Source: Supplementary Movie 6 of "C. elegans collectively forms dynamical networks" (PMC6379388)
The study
The authors grow very large numbers of C. elegans dauer larvae on dog food agar in Petri plates, film the worms that climb onto the inside of the plastic lid, and test how external conditions and the worms' own motility affect their group behaviour.

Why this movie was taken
It is an optogenetic test. The worms (strain ZX899 without its extrachromosomal array; lite-1 mutant, mec-4p::ChR2) carry the blue-light-activated channel channelrhodopsin-2 in the six touch neurons and were given its cofactor, all-trans-retinal. Three greyscale panels, left to right, show blue light exposures of 0.5, 1.0 and 2.0 s (blue labels, top left) at about 165 µW/mm². Light blue shading marks illumination. The panels appear to show the same area; the paper does not say so. Crowded worm aggregates are called bundles. Yellow clocks give seconds; the last left-panel reading is 94.9 s, against 288.9 s in the others. Scale bar 1 mm.

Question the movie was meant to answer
What, if anything, happens to worm aggregates during and after blue light exposures of different lengths?

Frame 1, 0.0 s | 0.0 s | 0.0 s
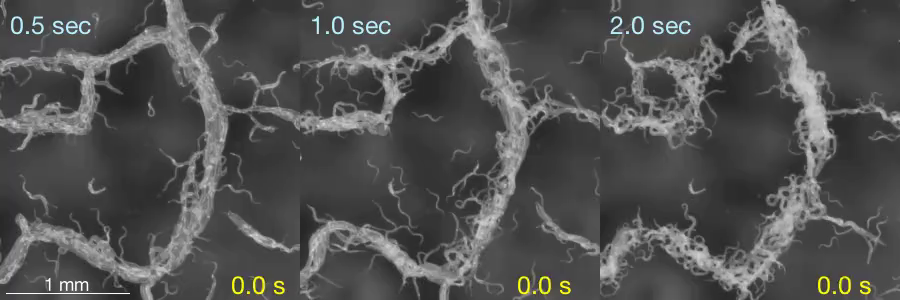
Hundreds of dauer larvae, the non-feeding, stress-resistant dispersal stage, have gathered into bundles that join in a branching network across the lid, with a few worms crawling alone in the gaps. Capillary attraction from the water film around each body probably holds the worms together, while their own undulation keeps the bundles changing.

The experiment acts through the six touch receptor neurons. Blue light opens channelrhodopsin-2 and depolarizes them, mimicking gentle touch; in single worms, exciting the anterior and posterior touch cells together usually triggers a reversal through the command interneurons. The lite-1 mutation removes most of the worm's innate blue-light avoidance, so a response should come mainly from these neurons. The question is whether many simultaneous individual responses change the aggregate.

No panel shows the illumination shading yet, but the starting states differ. In the 0.5 s panel, worms lie mostly parallel in compact cords; in the 1.0 s panel more bodies stick out from the edges; in the 2.0 s panel many worms are curled into loops, and the left branch is an open tangle beside a still dense main trunk. A bent worm lying in the same place in all three supports a shared area, so the looser state may be left over from earlier exposures, a guess that makes each panel its own baseline.

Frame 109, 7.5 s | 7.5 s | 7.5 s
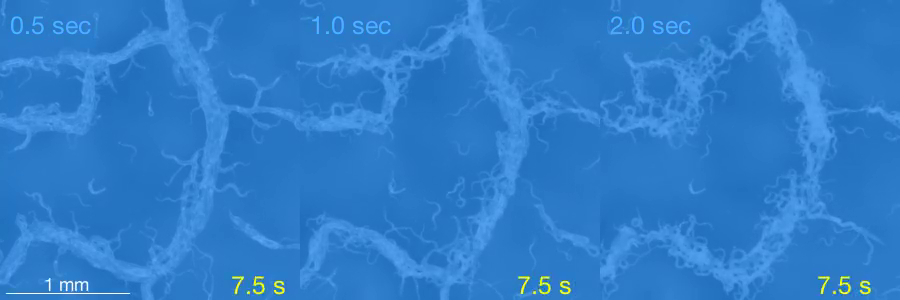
The touch neurons have just come under illumination in all three trials, so nearly all of this interval is an unstimulated baseline. Before the light, the bundles keep their paths and junctions while worms at their margins bend and slide. In the 2.0 s panel, one worm works free of the left tangle within the first few seconds and crawls alone into the gap, as the loops beside the lower bundle slowly rearrange. The aggregate therefore already exchanges worms at its edge, so a light response must exceed this slow turnover. The tangle does not tighten in these seconds, so any recovery from an earlier exposure is slower than that.

Channelrhodopsin-2 opens within milliseconds, and the motor response usually follows in under a second or so. No bundle has visibly changed at this moment, although the shading lowers contrast. The bent worm has not moved at all, so it is probably dead or inactive, which strengthens its use as a landmark.

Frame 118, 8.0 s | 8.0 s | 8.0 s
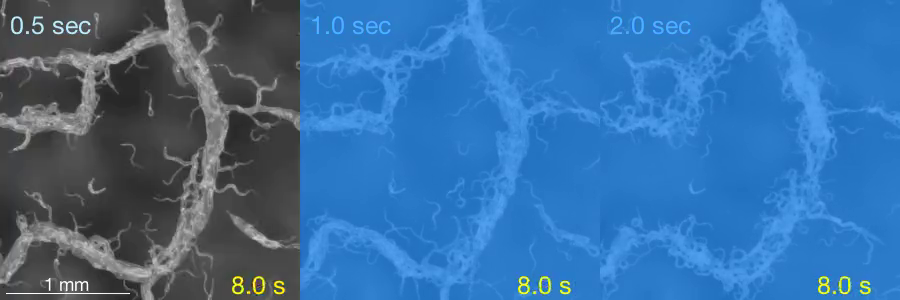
The touch neurons in the 0.5 s trial have just lost their stimulus, while those in the other two trials are still being driven. Known channelrhodopsin-2 kinetics suggest that the channels close within tens of milliseconds, so any later movement in the 0.5 s trial must come from the downstream motor circuit or from contact between worms, not from continuing light.

So far the aggregate has not responded clearly. In the 0.5 s panel the cords keep their width, path and junctions. Two lone worms in the gap change shape and slide a fraction of a body length, while the bent landmark worm stays still. Heads cannot be told from tails here, so these movements could be reversals or ordinary crawling. Loops along the main trunk look sharper, but contrast returned with the end of the shading, so this is not evidence of loosening. The 1.0 and 2.0 s bundles also hold their form, suggesting that any collective change takes longer than half a second.

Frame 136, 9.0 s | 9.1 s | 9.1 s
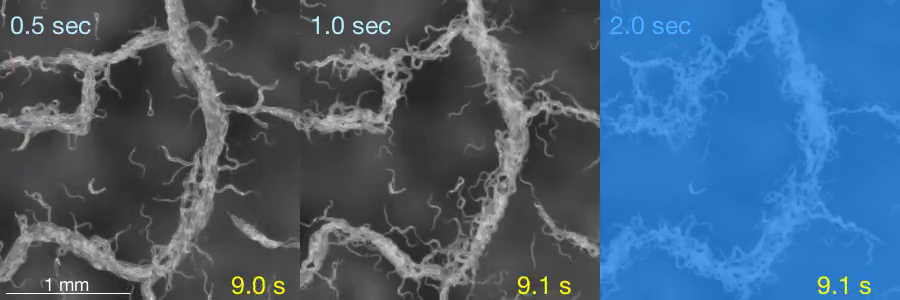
The touch neurons in the 1.0 s trial lost their drive at about 8.5 s, so only those in the 2.0 s trial are still being stimulated. About 1.5 s after onset, the individual worms keep moving but the aggregate has not visibly reorganised. In the 0.5 s trial, a second after its light ended, the cords keep their width and junctions, with only slight bending of protruding and lone worms.

In the 1.0 s trial, a lone worm in the gap opens from a U into a shallow wave, and another slides and bends against the motionless landmark worm. The bundle beside them keeps its outline and its existing loops. These movements fit either touch-evoked turning or ordinary crawling. In the 2.0 s trial the tangle and trunk also hold, though small shifts are hard to see under the shading.

Any touch response inside a bundle may be masked because neighbours and the water film constrain each body. If loosening comes, it probably needs many such movements to add up over seconds.

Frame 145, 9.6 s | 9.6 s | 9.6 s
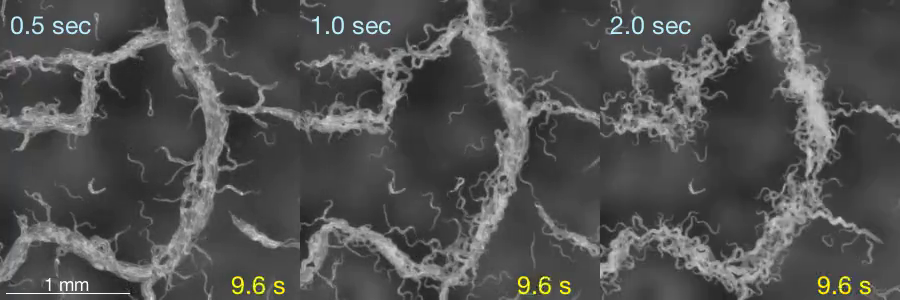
All the touch neurons are now without optogenetic drive, as the 2.0 s exposure ended during this interval. Channelrhodopsin closes too quickly to sustain the response, so any further movement should come from the downstream motor circuits or from pushing between neighbours.

In the 2.0 s trial, a free worm below the left tangle folds from a gentle curve into a deep hook, and a worm protruding from the tangle's side deepens its bend while staying attached. Deep bending fits a touch-evoked reversal or turn, but an ordinary crawling bend could look similar. The tangle keeps its main gaps and strands, yet compared with the last unshaded view before the light, its margins and the trunk's carry more bent, protruding bodies: the aggregate's outline is about 7% longer and it covers about 3% more area. Loosening has therefore probably begun at the edges, while the dense core still holds.

The 0.5 and 1.0 s bundles keep their paths and junctions, with outlines only about 3 and 4% longer. Thus, about two seconds after onset, worms at the margins are changing posture before any clear dispersal, so even the longest exposure has not broken up a bundle while the light was on.

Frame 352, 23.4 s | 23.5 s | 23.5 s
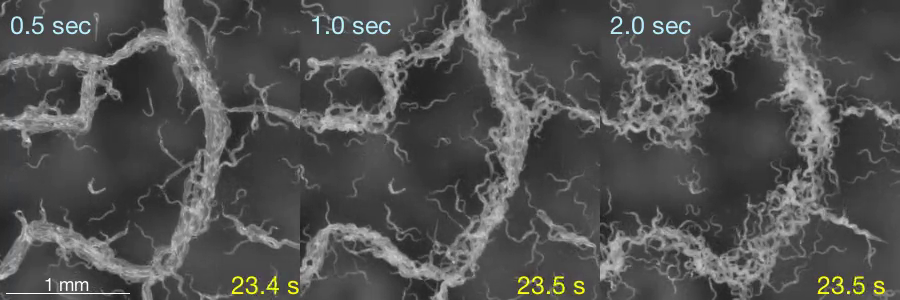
The worms become more active after the light in all three trials, and the aggregate given 2.0 s loosens over the roughly 14 s after its touch neurons lost their drive, so both responses far outlast channelrhodopsin current. At 14–24 s, the pattern of bodies changes about 1.4, 2 and 2 times as fast as before the 0.5, 1.0 and 2.0 s exposures. In the 2.0 s trial the trunk's dense core thins into an open mesh, the lower bundle broadens into loops with gaps between bodies, and looped worms fill the narrow neck between them; the worm-covered area grows by about 15%. Worms leave gradually: one slides out of the lower trunk's flank and crosses to the landmark worm, while another leaves the upper trunk and crawls down beside the lower trunk.

Touch-evoked reversals and turns probably put neighbours out of alignment, and continued undulation then breaks the water-film contacts. In single worms, taps sensed by these neurons raise crawling speed for up to two minutes, more so after more taps (PMC6162336), so lasting arousal is a good candidate.

The 1.0 s trial also gains more free worms and a looser lower-right side strand, but its main bundles hold. In the 0.5 s trial only the lower-right strand clearly thins. This suggests a dose effect, though the 2.0 s bundles started looser.

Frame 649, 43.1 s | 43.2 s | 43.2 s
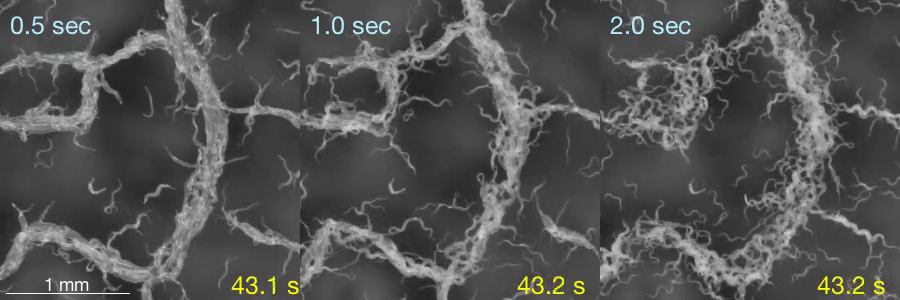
The aggregate given 2.0 s of light goes on losing worms into the gaps until about 33 s after its touch neurons lost their drive. Its compact core shrinks by about another seventh, mostly by 30 s, while worms come to cover about 10% of the central gap instead of 4%, so loss still exceeds capture. The lower trunk and bundle remain a mesh of coiled bodies, and looped worms fill much of the ring-shaped gap in the left tangle without restoring parallel packing. A worm leaves the trunk's flank, crosses another in the gap at about 33 s, and the two part within seconds, so brief contact alone does not bind them. From about 37 s, however, several worms stay together as a short strand projecting from the trunk. Capillary attraction is probably still present, but highly bent, active bodies share too little length to lock together.

The 0.5 s aggregate is consolidating instead as its worms' extra activity eases toward the level before the light: the right-hand side branch loses its cross-branches, and the lower-right strand thickens. The 1.0 s trial is mixed, its side strands tightening while the lower trunk stays loose. Recovery therefore seems slower after longer light, though unequal baselines still limit that comparison.

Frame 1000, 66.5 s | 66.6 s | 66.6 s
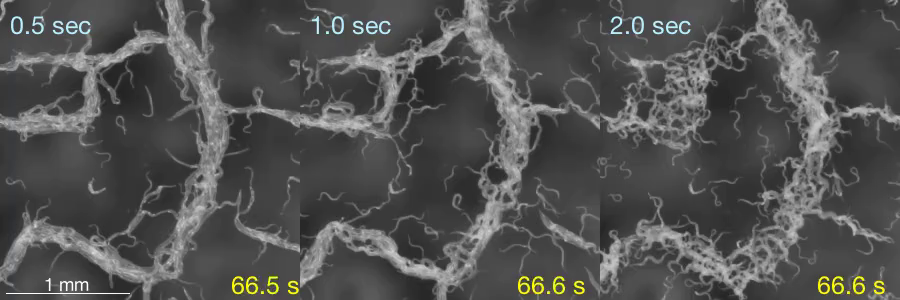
The aggregate given 2.0 s of light remains loosened nearly a minute after its touch neurons lost their drive. The left tangle and lower trunk are still meshes of looped worms. Lone worms in the central gap rise from about four to six or seven between 44 and 58 s, then fall to about five, so release exceeds capture only briefly before the two come near balance. The short strand projecting from the trunk shrinks to a reworked stub, showing that such contacts are easily remade. Part of the upper trunk looks smoother, perhaps the first realignment.

The other aggregates show that cohesion is local and dynamic. In the 0.5 s trial, where activity is back at its level before the light, worms build a thin strand between trunk and lower bundle, and others link the lower-right strand to the trunk. In the 1.0 s trial, the lower bundle gains parallel packing, yet a round gap opens in the lower trunk and worms line up loosely across the central gap past the landmark worm. Worms reaching between bundles probably let capillary contacts seed new connections, so recovery may rewire the network rather than simply restore it.

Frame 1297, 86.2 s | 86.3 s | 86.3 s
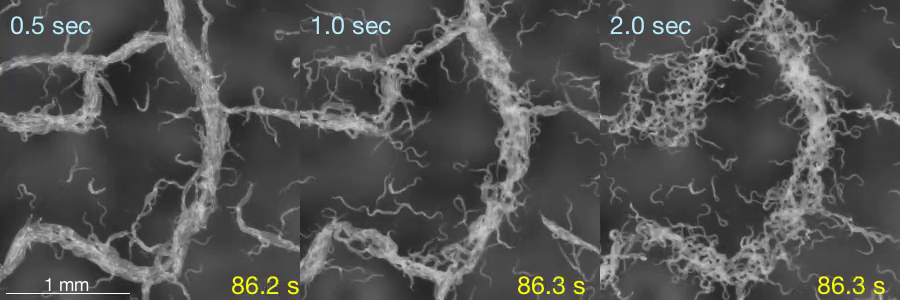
The aggregate given 2.0 s of light is still coming apart about 77 s after its touch neurons lost their drive. In its left tangle, the arch of worms leading to the trunk thins toward a broken line, leaving the tangle nearly an island of looped bodies. The upper trunk keeps a dense core but gains a fringe of protruding worms, so the smoothing I suggested might be the first realignment did not last. Several worms leave the open gap or rejoin the trunk's flank, so capture continues without restoring parallel packing.

The 1.0 s aggregate also loosens again without new light: its left branch becomes ragged and the chain crossing the gap disperses, although the round hole in the lower trunk closes. In the 0.5 s trial the main cords hold, while the lower-right strand loses its link to the trunk and the nearby thin strand bows into a wide loop.

Sustained arousal or worm-to-worm disturbance probably keeps weakening the looser bundles, whereas long parallel contacts stabilise compact ones. Spontaneous turnover could also contribute.

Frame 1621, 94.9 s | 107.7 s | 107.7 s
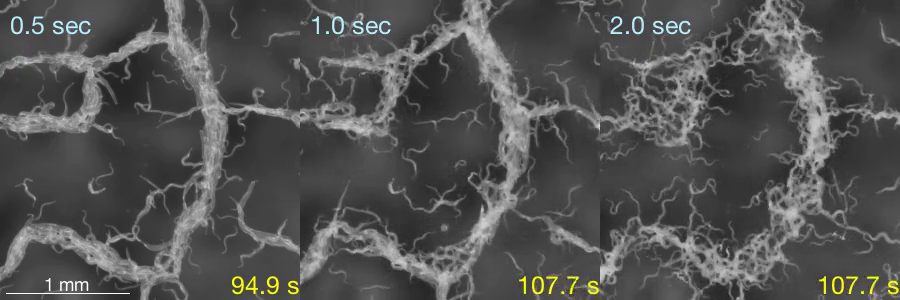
The aggregate given 2.0 s of light remains dispersed about 98 s after its touch neurons lost their drive, with no lasting return to parallel packing. Worms at the left tangle's edge briefly link with the clump in the former arch around 97–101 s, but this slender chain breaks by about 104 s. Another pair reaching from the tangle separates near 94 s, and one worm then flexes in the central gap with little net travel. Brief contacts form readily but do not last, probably because bending shortens the shared water-film contact faster than neighbours can align.

The 1.0 s aggregate diverges locally: its upper trunk becomes smoother and more cord-like, while the left branch stays ragged and worms near the lower trunk form a thin link toward the lower-right strand. This fits patchy recovery alongside turnover.

In the 0.5 s trial, the wide loop opens into branching side strands while the main cords hold. Its clock and worms then freeze at 94.9 s, so the later stillness marks the end of the recording, not quiescence.

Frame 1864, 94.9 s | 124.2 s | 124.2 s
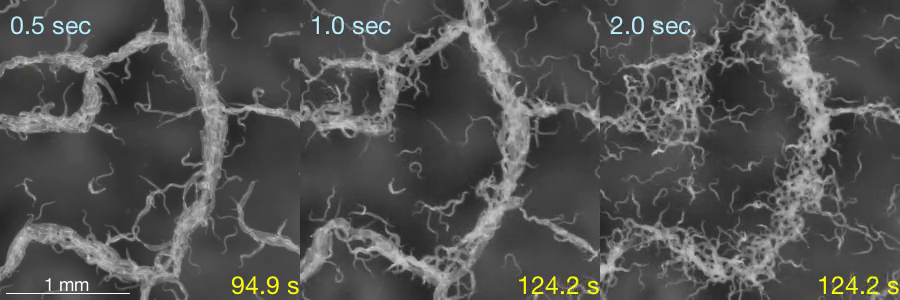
The aggregate given 2.0 s of light is still expanding into a mesh about 115 s after its touch neurons lost their drive. The middle of its trunk thins and bristles with protruding worms while the upper trunk keeps its dense core, and wider gaps open between bodies in the left tangle. Worms passing the landmark worm form a chain that spans from tangle to lower bundle at about 116 s, then separates from the bundle by about 119 s. One worm apparently leaves this chain and crawls across the gap toward the trunk. A few worms stay clustered at the landmark, so an inactive body may briefly anchor contacts that active worms keep breaking.

The 1.0 s aggregate is now recovering more broadly: gaps in its lower trunk close, and the lower-right strand becomes a narrow cord joined to the trunk. Worms clustered in the gap reach the trunk's flank by the end. Alignment probably lengthens shared water-film contacts and so stabilises itself, although the left branch remains ragged. The 0.5 s recording is still frozen and adds nothing.

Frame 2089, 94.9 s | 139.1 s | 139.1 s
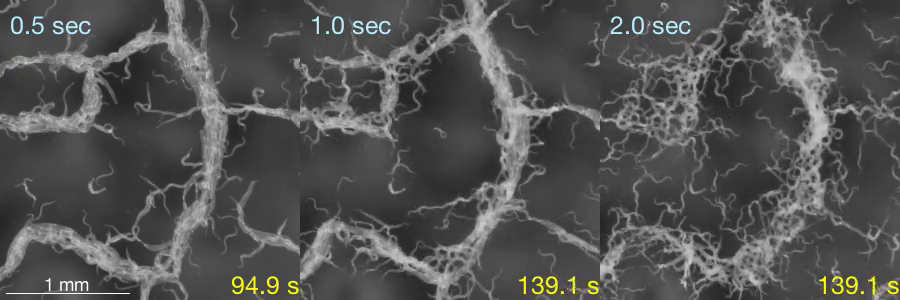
The aggregate given 2.0 s of light now separates into two states about 130 s after its touch neurons lost their drive. Worms in the upper and middle trunk gather into a compact core, with a dense knot at its top clear from about 131 s, while the lower trunk, lower bundle and left tangle open into wider-holed meshes. Local regathering can therefore accompany continued loosening, probably because crowding at the core increases shared water-film contact. The knot lacks obvious parallel packing, so it may be a pile-up rather than true recovery.

Worms hanging from the upper arch meet the tangle's projecting chain near 134 s but part from it by 136 s, again showing that contacts at tips are weak.

In the 1.0 s trial, recapture continues: the central gap nearly empties of lone worms and the lower trunk stays compact, although its junction with the lower bundle is still full of loops and a thin strand of worms grows from its flank. Scattered worms can therefore return before a junction realigns. The 0.5 s recording remains frozen.

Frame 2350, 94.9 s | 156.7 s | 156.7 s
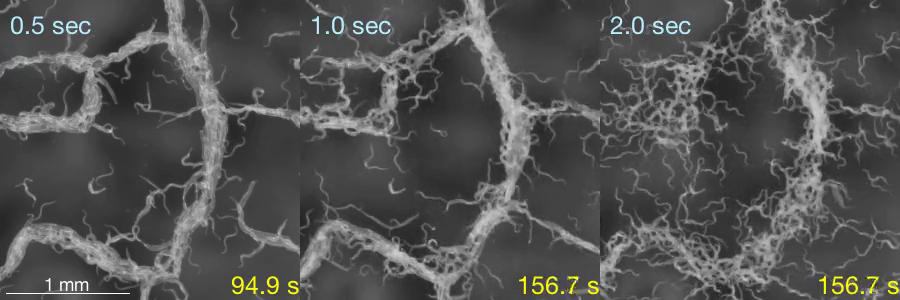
The aggregate given 2.0 s of light continues to disperse about 147 s after its touch neurons lost their drive, and its dense knot proves temporary. A tuft of worms pushes out from the knot's side from about 145 s; the knot then loses its rounded shape and opens into looped bodies, supporting a pile-up rather than recovery. The middle trunk keeps a narrow, compact core, but the trunk just below it thins to a few loosely linked worms. The left tangle also loses much of its mesh as its worms spread apart. A worm bridging the upper arch and knot near 145 s separates within seconds. Crowding alone therefore does not stabilise a bundle, probably because active worms can leave unless their bodies align.

In the 1.0 s trial, the upper trunk and lower-right cord hold, while the junction with the lower bundle stays looped and worms collect in a loose line above that bundle. Persistence and turnover thus coexist locally. The 0.5 s recording remains frozen.

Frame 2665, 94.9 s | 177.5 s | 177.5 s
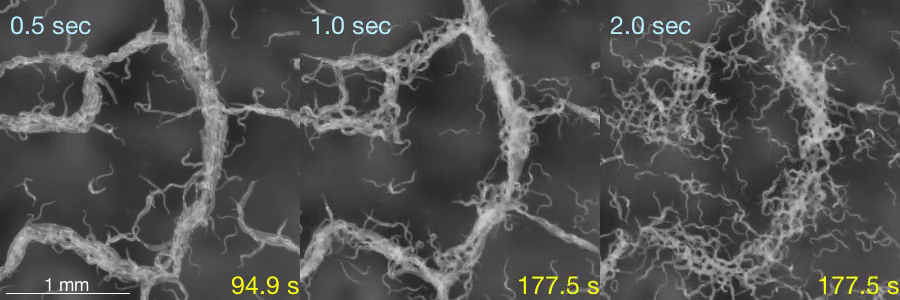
The aggregate given 2.0 s of light stays dispersed about 168 s after its touch neurons lost their drive, and the last compact part of its trunk is opening too. The middle trunk's narrow core breaks into looped bodies with holes between them, so even that dense stretch was not stable. The left tangle draws in slightly into a net of ring-like loops, but without parallel packing.

Partial alignment gives only brief stability: worms beside the tangle lie together as a strand from about 160 to 170 s, then splay apart. Worms also gather in a star around the landmark worm near 167 s, loosen into an open ring, and link toward the lower trunk by the end, supporting its role as a temporary anchor.

In the 1.0 s trial, the line of worms above the lower bundle thins and that bundle's junction becomes less looped. The left branch looks fuller, while a tuft persists on the lower trunk's flank. Recapture probably now exceeds loss there, though only locally. The 0.5 s recording remains frozen.

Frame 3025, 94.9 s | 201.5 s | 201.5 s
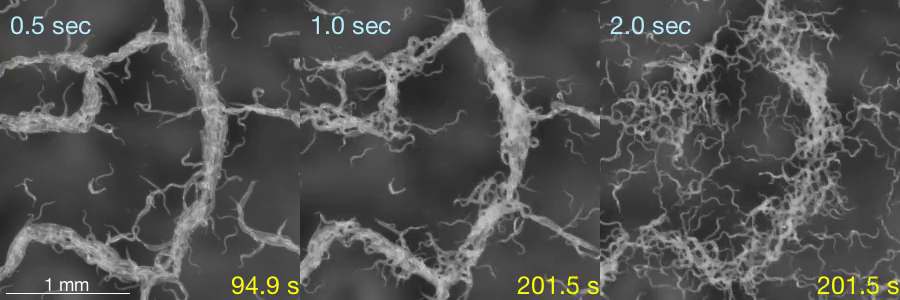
The aggregate given 2.0 s of light now spreads into its own gaps about 192 s after its touch neurons lost their drive. Worms from the left tangle extend into the central space, and by the end many lie singly or touch end to end, forming a sparse web toward the landmark worm and lower bundle. A chain past the landmark reaches a tuft from the lower trunk near 185 s but breaks by about 190 s, while a small ring persists around the landmark. The upper trunk regathers into a denser band from about 190 s, though the trunk below stays a mesh of loops. Its earlier opening was therefore reversible, and loss and regathering probably operate together, with crowding favouring recapture.

In the 1.0 s trial, worms extend a strand from the left branch into the gap by about 193 s, which then splays at its tip. The upper trunk holds while the lower trunk's tuft remains, so local exchange continues without wholesale dispersal. The 0.5 s recording remains frozen.

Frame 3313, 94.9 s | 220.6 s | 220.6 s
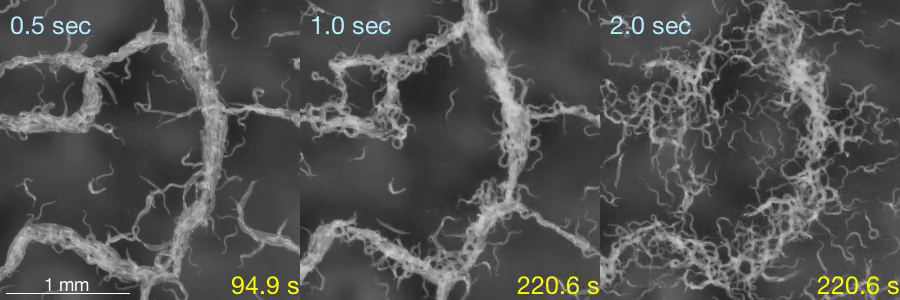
The aggregate given 2.0 s of light stays a mesh about 211 s after its touch neurons lost their drive, but some dispersed worms are now being recaptured. Worms around the landmark draw into a clump near 208 s, then link upward to the tangle and down toward the lower bundle, a connection still present at the end. Fewer lone worms remain just above that bundle, which stays full of ring-like holes. A ring on the trunk's flank persists for about 16 s, so curled worms can hold contacts without parallel packing. Recapture probably restores connection before alignment. The upper trunk's dense band meanwhile shrinks to a smaller knot, so its regathering was again temporary.

In the 1.0 s trial, the left branch pulls in its projecting strand by about 217 s and sharpens into a frame, while the lower-right cord narrows. Loops increase along the trunk and lower junction, however, so consolidation remains local. The 0.5 s recording is still frozen.

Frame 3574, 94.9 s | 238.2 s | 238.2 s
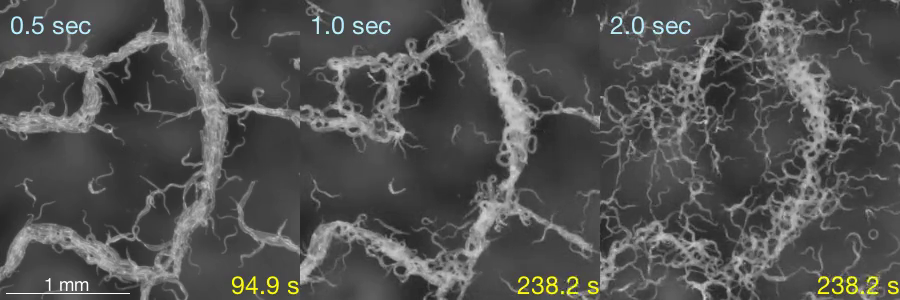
The aggregate given 2.0 s of light remains a mesh about 229 s after its touch neurons lost their drive, while its loose worms assemble into slender chains. Lone worms crawling in the central gap gather into a short strand by about 229 s. The strand lengthens, joins worms hanging from the upper trunk by 235 s, and becomes a sparse, branching web by the end. Chance contacts probably capture worms faster than their bodies can align, so the network regains links without cohesion.

Dense packing is still not stable: the upper trunk's knot spreads into looped bodies, and the aligned tuft on the lower trunk splays by about 230 s. The ring at the landmark persists, although its link down to the lower bundle thins.

In the 1.0 s trial, worms keep the main trunk and lower-right cord intact, but more loops stand out from the trunk's flanks and the left branch frays at its lower tip. Recovery there remains incomplete. The 0.5 s recording is still frozen.

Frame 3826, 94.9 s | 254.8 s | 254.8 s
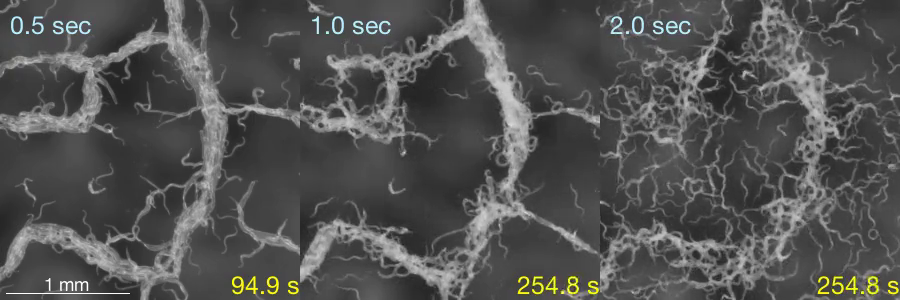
The aggregate given 2.0 s of light continues to trade cohesion for spread about 245 s after its touch neurons lost their drive. Worms fill more of the central gap singly or in thin end-to-end chains. A strand hanging from the left tangle shortens by about 246 s as other worms move into the space below. The landmark ring persists but loses its direct link to the lower bundle after about 246 s. By the end, worms beside it form long, slender lines that barely overlap along their lengths, so the web makes many contacts but probably little lasting adhesion. The upper trunk opens further into loops, while the lower bundle remains a holed mesh, so neither shows recovery of parallel packing.

In the 1.0 s trial, the upper trunk stays compact, but its neck above the lower junction narrows and looped worms crowd the junction itself. The left branch keeps its frame while fraying below. Cohesion and local loosening therefore still coexist. The 0.5 s recording remains frozen.

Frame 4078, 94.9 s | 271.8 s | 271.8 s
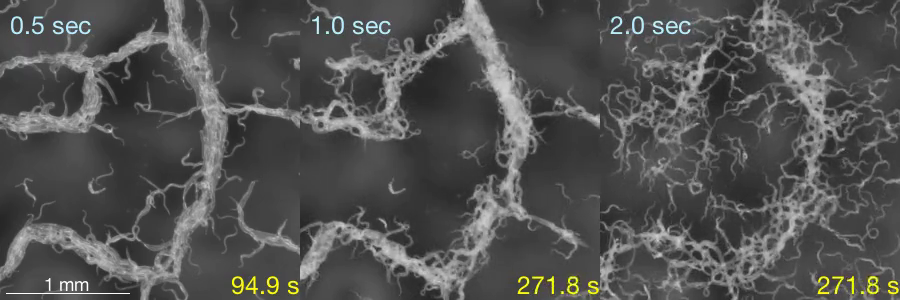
The aggregate given 2.0 s of light stays a mesh about 262 s after its touch neurons lost their drive, but its sparse web contracts into separate clusters. The long chains beside the landmark kink and part by about 266 s. Some of their worms then gather near the lower trunk, while others collect below the left tangle, leaving the space between them emptier. The landmark ring tightens into a small, nearly isolated loop, supporting its role as a local anchor. A few worms in the gap lie side by side by about 268 s and stay clustered to the end. Longer side contacts probably hold better than end-to-end links, which bending easily breaks, but the trunk and lower bundle still lack parallel packing.

In the 1.0 s trial, the upper trunk holds while the lower-right cord shortens and frays at its tip, and the right-hand side strand loosens. Its earlier consolidation was therefore reversible. The 0.5 s recording remains frozen.

